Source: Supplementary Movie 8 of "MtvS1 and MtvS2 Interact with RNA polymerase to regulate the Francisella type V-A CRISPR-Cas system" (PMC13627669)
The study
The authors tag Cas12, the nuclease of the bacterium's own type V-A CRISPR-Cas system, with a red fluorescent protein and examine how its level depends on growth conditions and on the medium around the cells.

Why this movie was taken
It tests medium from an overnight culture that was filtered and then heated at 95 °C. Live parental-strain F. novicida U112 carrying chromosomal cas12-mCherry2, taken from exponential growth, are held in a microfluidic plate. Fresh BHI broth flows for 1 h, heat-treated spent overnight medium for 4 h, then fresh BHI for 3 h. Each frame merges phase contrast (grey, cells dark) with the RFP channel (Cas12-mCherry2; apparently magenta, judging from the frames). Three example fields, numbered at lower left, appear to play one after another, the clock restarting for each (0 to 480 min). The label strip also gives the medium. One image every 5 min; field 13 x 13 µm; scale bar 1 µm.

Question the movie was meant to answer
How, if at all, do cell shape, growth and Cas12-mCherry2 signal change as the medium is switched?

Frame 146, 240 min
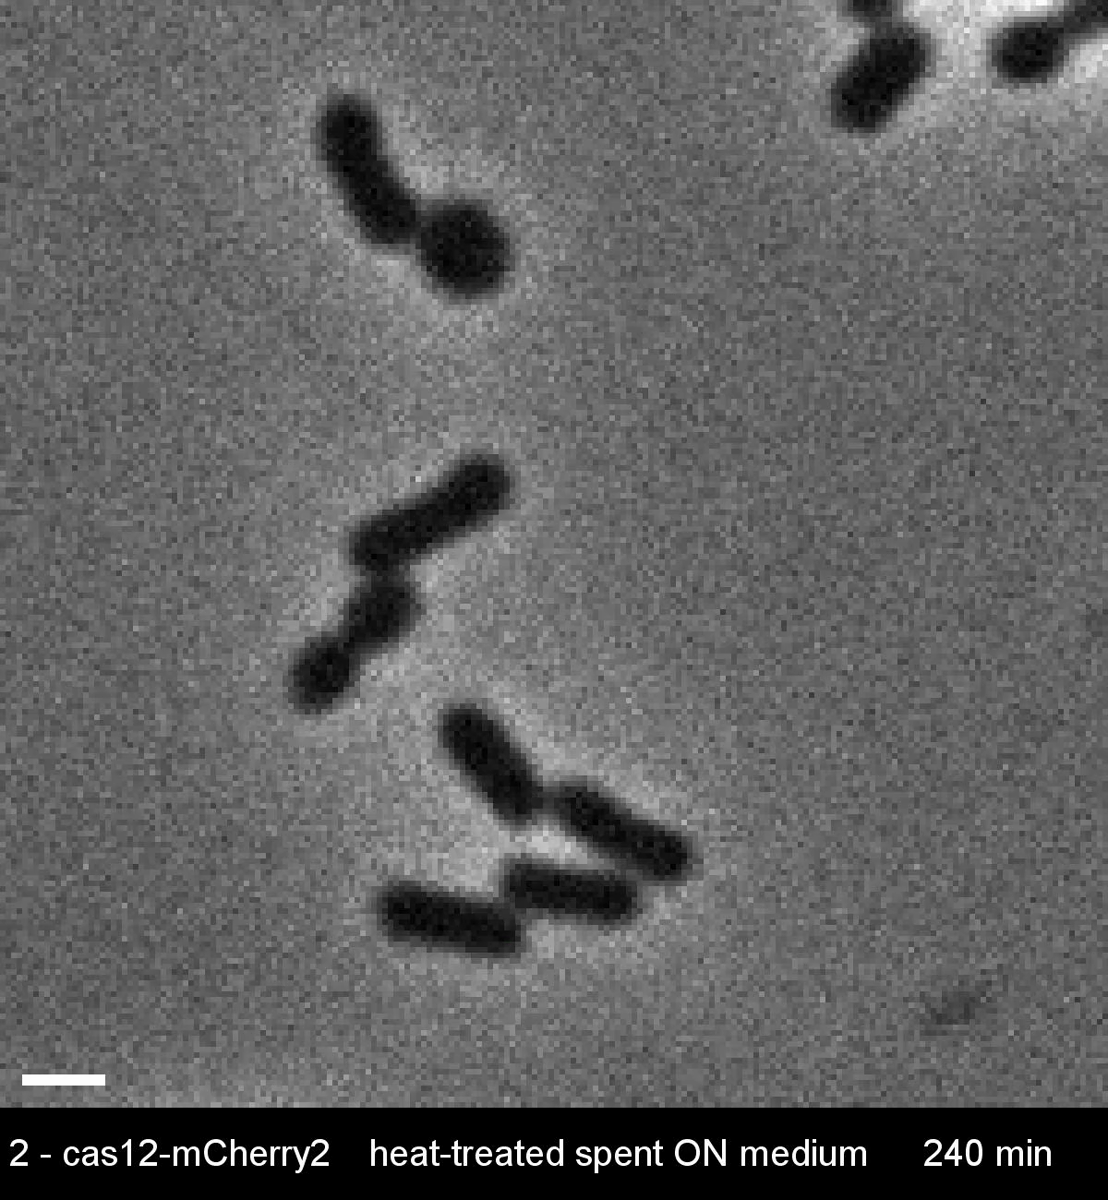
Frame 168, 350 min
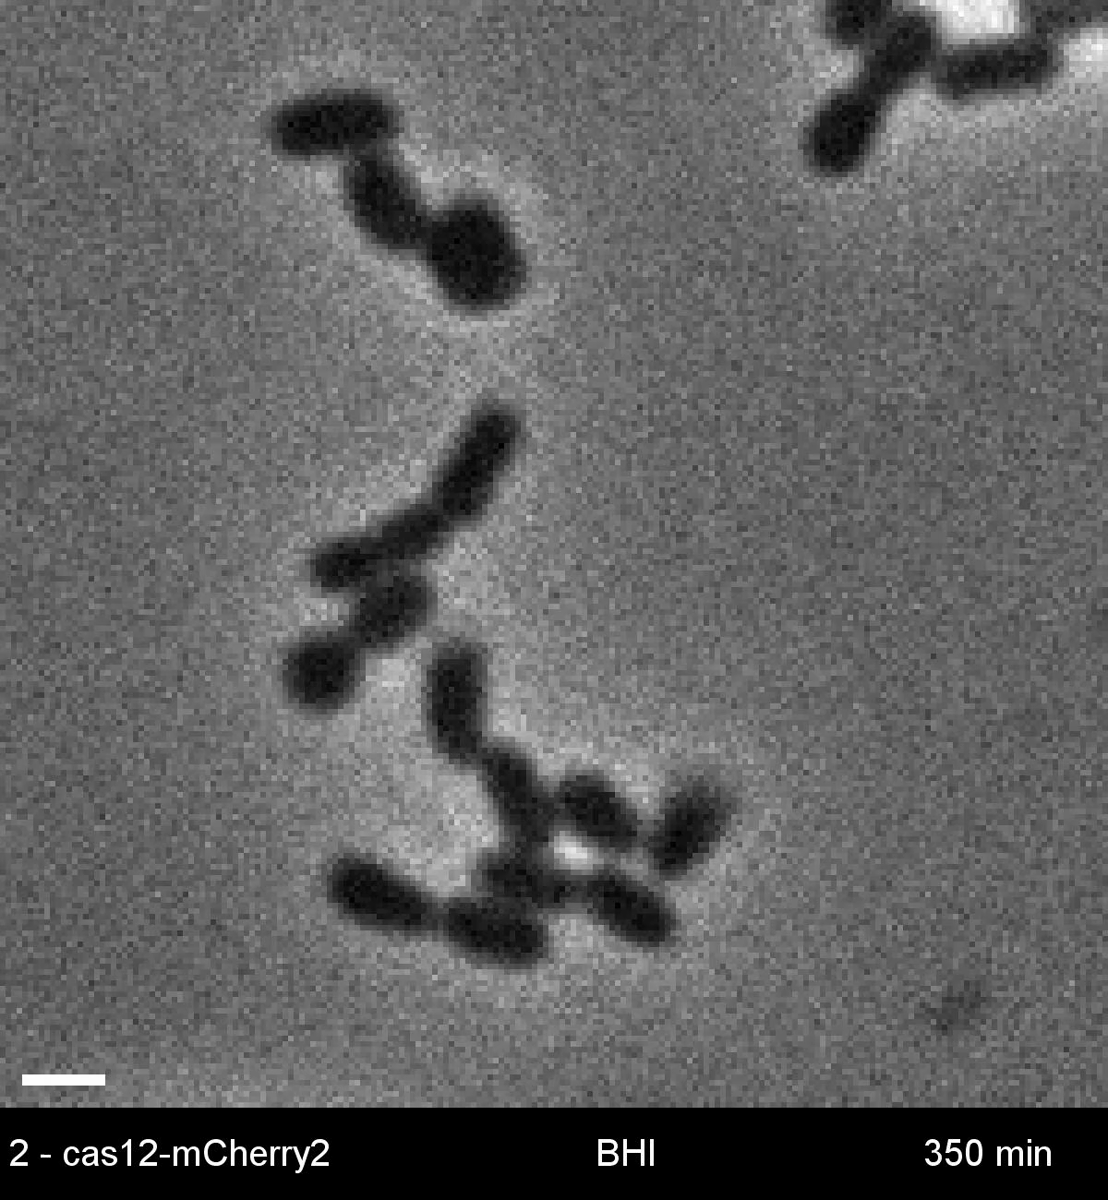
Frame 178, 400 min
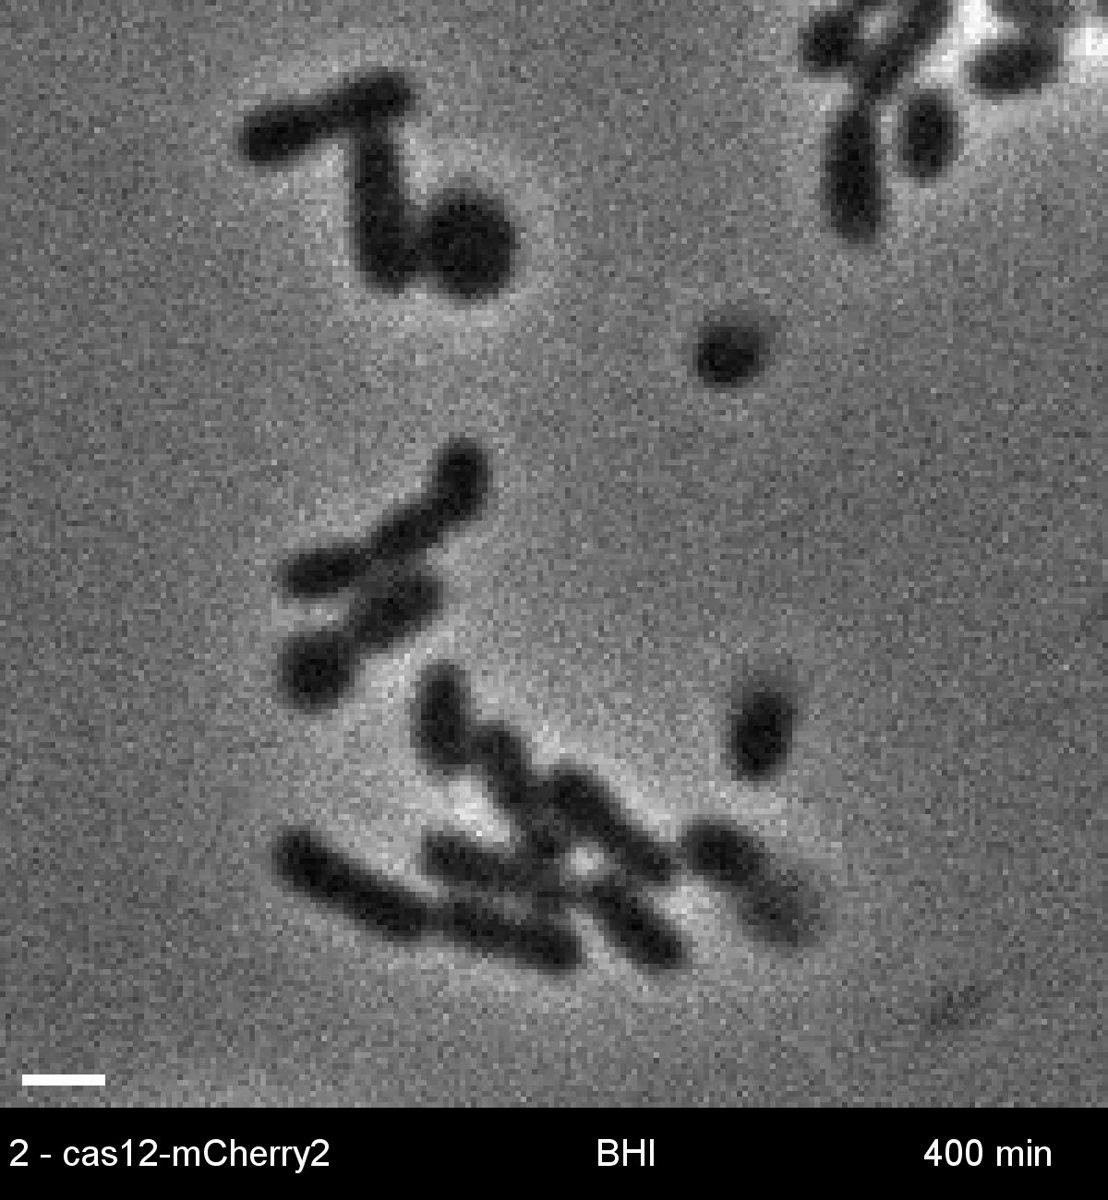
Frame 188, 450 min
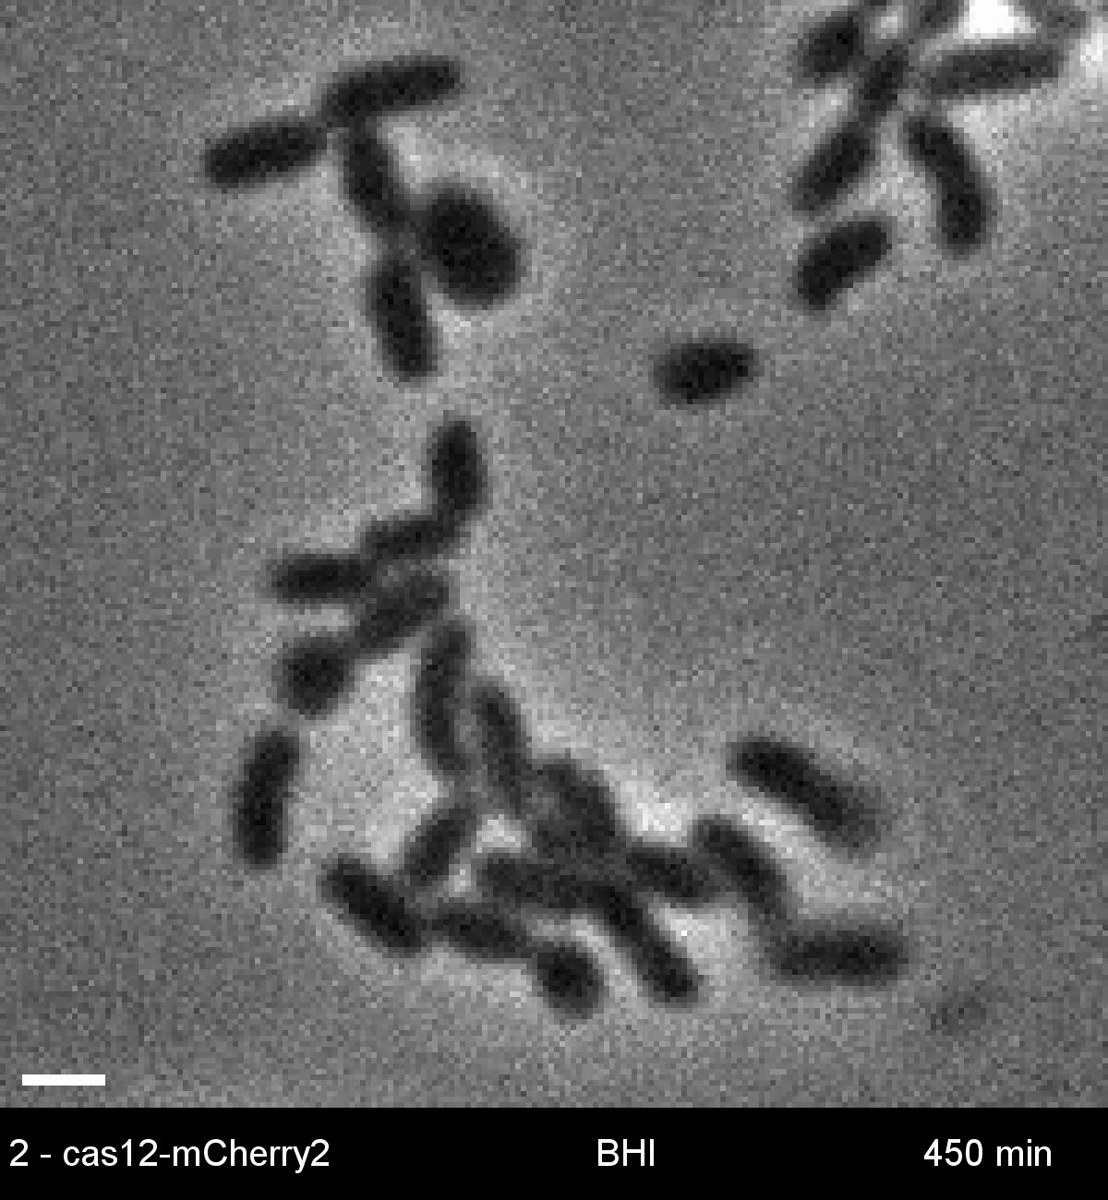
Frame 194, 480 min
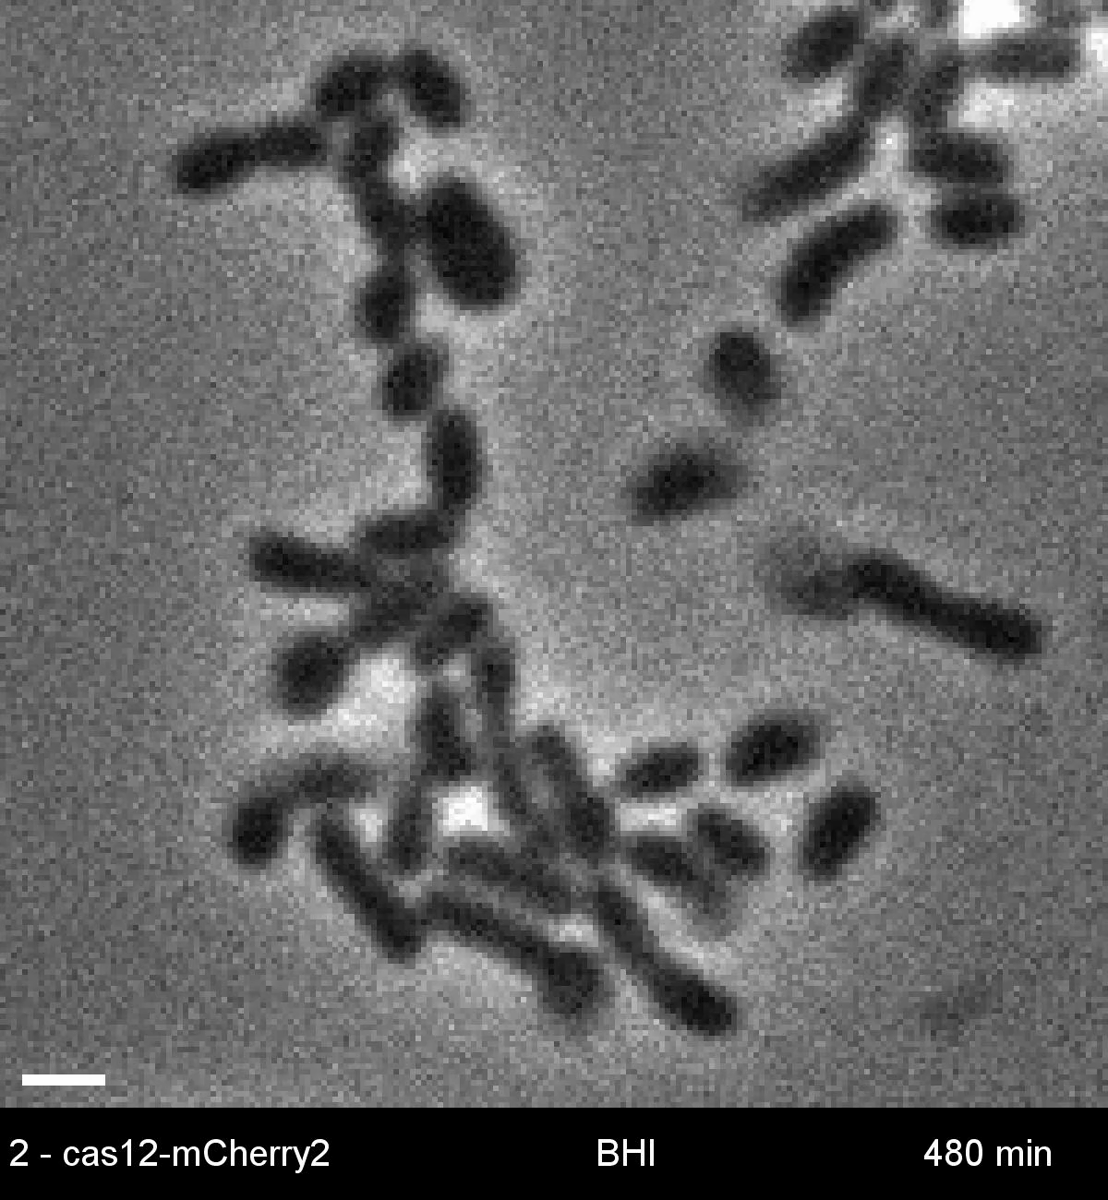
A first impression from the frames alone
A late wave of constriction starts in spent medium, before fresh BHI returns. Seen: after more than 2 h with almost no area gain, five cells in two fields constrict between about 210 and 275 min. A waist also appears in one cell of field 2's lowest group at about 260 min, before the return near 300 min. Field 1's upper cell and field 3's upper central cell follow at about 310-315 min. Inference: the burst attributed to BHI release may be partly the tail of a division wave set by the earlier downshift, for example slow completion of chromosome replication begun in rich medium. Established: starved bacteria can undergo reductive division. What stands out is the clustering roughly 2.5-3.5 h after the downshift, in cells born at similar times. Without a control kept in spent medium, clock and release cannot be separated.

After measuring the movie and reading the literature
Some cells divide, smaller, in heated spent medium
In heated used medium Francisella cells grew about ten times more slowly, yet 9 of 18 followed cells, in 2 of 3 fields, pinched to divide 2-3.5 hours after the switch and before fresh medium returned.

What cannot be tested comes first: no movie holds cells in heated medium past 300 min, and none carries a DNA or division marker. Cause and timer are therefore inferred.

The first reader saw cells pinching before fresh broth returned. That is right. I followed 18 cells, many of them sisters, and scored waist and area. Nine of 18 constrict before 300 min, eight by measurement and one by eye, at about 190-260 min; a tenth is ambiguous. They lie in two of three fields. No cell passes the rule at 80-185 min, although two show shallow dips that reverse. The deeper waists match those of divided BHI mothers and are plain by eye. Pooled growth changes slope only at 300-305 min, so these are not responses to returning BHI.

Two parts of the reading need correction. Growth had not stopped: constricting cells grow at roughly 0.03-0.1 per hour, about a tenth of the BHI rate. And a discrete timed wave is not established: most onsets fall at 240-260 min, but the earliest is in a cell born after the switch, and others follow release.

Shape goes with the outcome. Nine of 10 cells that lengthened by at least 0.29 um had a waist, against 0 of 6 that lengthened less, though pinching itself adds length. Size at onset is below that of the cell's own mother in 7 of 7 comparable cells, once only slightly; the overall ranges overlap. The simplest account is reductive division after a downshift, which theory predicts (PMC10163005), although it predicts faster division and here it is delayed. Only the case is new. Replication run-out is possible and untested.

The post-BHI burst is thus partly a continuation, as the reader suspected. But release probably speeds it: 5 of the remaining 8 constrict within 25 min.

In untreated spent medium, 0 of 25 cleanly tracked cells, 0 of 8 in the matching strain, form a lasting new waist at 160-300 min (frames 8-12, 17-19), sampled more coarsely. Two Movie 6 cells dip and recover, and one excluded rod looks notched before rounding. The measure finds 4 of 4 divisions in BHI. The paper says heating 'eliminated' the activity and shows 240 min stills; the passages read mention neither the slowdown nor the divisions. A heat-labile block on division is possible, but batches are unmatched, there is one heated movie, and by field the contrast is 2 of 3 against 0 of 3.

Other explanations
A. Wave timed by downshift or birth (first reader). For: 0 of 18 cells pass at 80-185 min, and 7 of 9 onsets fall at 240-260. Against: the earliest (190) is in a cell whose mother had no waist at 75 min and divided at about 85-105 min, and onsets continue after 300. With 18 related cells a loose wave is not excluded; about 0.25.
B. Slow ordinary cycle with a set added growth. For: area at onset is 1.14-1.26 times that at 80 min. Against: some unconstricted cells had gained as much by 300 min (1.21-1.29). About 0.25 as sole rule.
C. Early BHI. Against: growth breaks at 300-305 min. Under 0.05.
D. Focus, tilt or segmentation. Against: waists are plain by eye and several become separate daughters. It may explain the ambiguous edge cell and the shallow reversing dips. Under 0.05 overall.
E. BHI release drives divisions. Against: 9 of 18 began earlier. For: by hand from a check, about 0.4 onsets per cell-hour at 190-300 min (10 events) against about 1.5 at 300-340 (5 events), so release probably speeds constriction.

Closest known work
Nearest opened: PMC10163005 (passages). Theory of bacterial growth and size control, compared with E. coli data for shifts, predicting that after a downshift cells put division before biomass and shrink. Same: smaller size at division. Differs: it predicts transiently faster division; here it is delayed 2-3.5 h, in another species. Left as new: only the case, F. novicida rods in heated spent medium.
PMC9719910 (opened, passages): E. coli growth responds at once to spent/fresh switches; it cites slow growth and division of B. subtilis long after entry into stationary phase. Differs: in the passages read, no waist timing, no heating.
PMC6217170 (abstract only): FtsZ synthesis and degradation predict the first division of starved E. coli.
PMC13639054 (abstract only): E. coli stops growing at once on carbon loss.
No Francisella report turned up in 3 searches.

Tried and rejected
Early BHI leak (growth break at 300-305 min). One birth-time clock (earliest onset in a late-born cell). One size threshold (onset area spans about 0.7-1.1 um2). My first draft gave BHI onset as 1.1-1.5 um2; rechecking gives about 0.93-1.4 for the main-movie mothers, so the claim now rests on mother-daughter comparison. Three constricting cells gained little area after BHI (one in field 2, two at an edge of field 3, one of them ambiguous), but the others measured regrow at 0.33-0.48/h; not pursued. One control run failed on memory, one printed nothing because of my length filter; both redone. Three Movie 6 labels swap or merge and are left out of the 25.

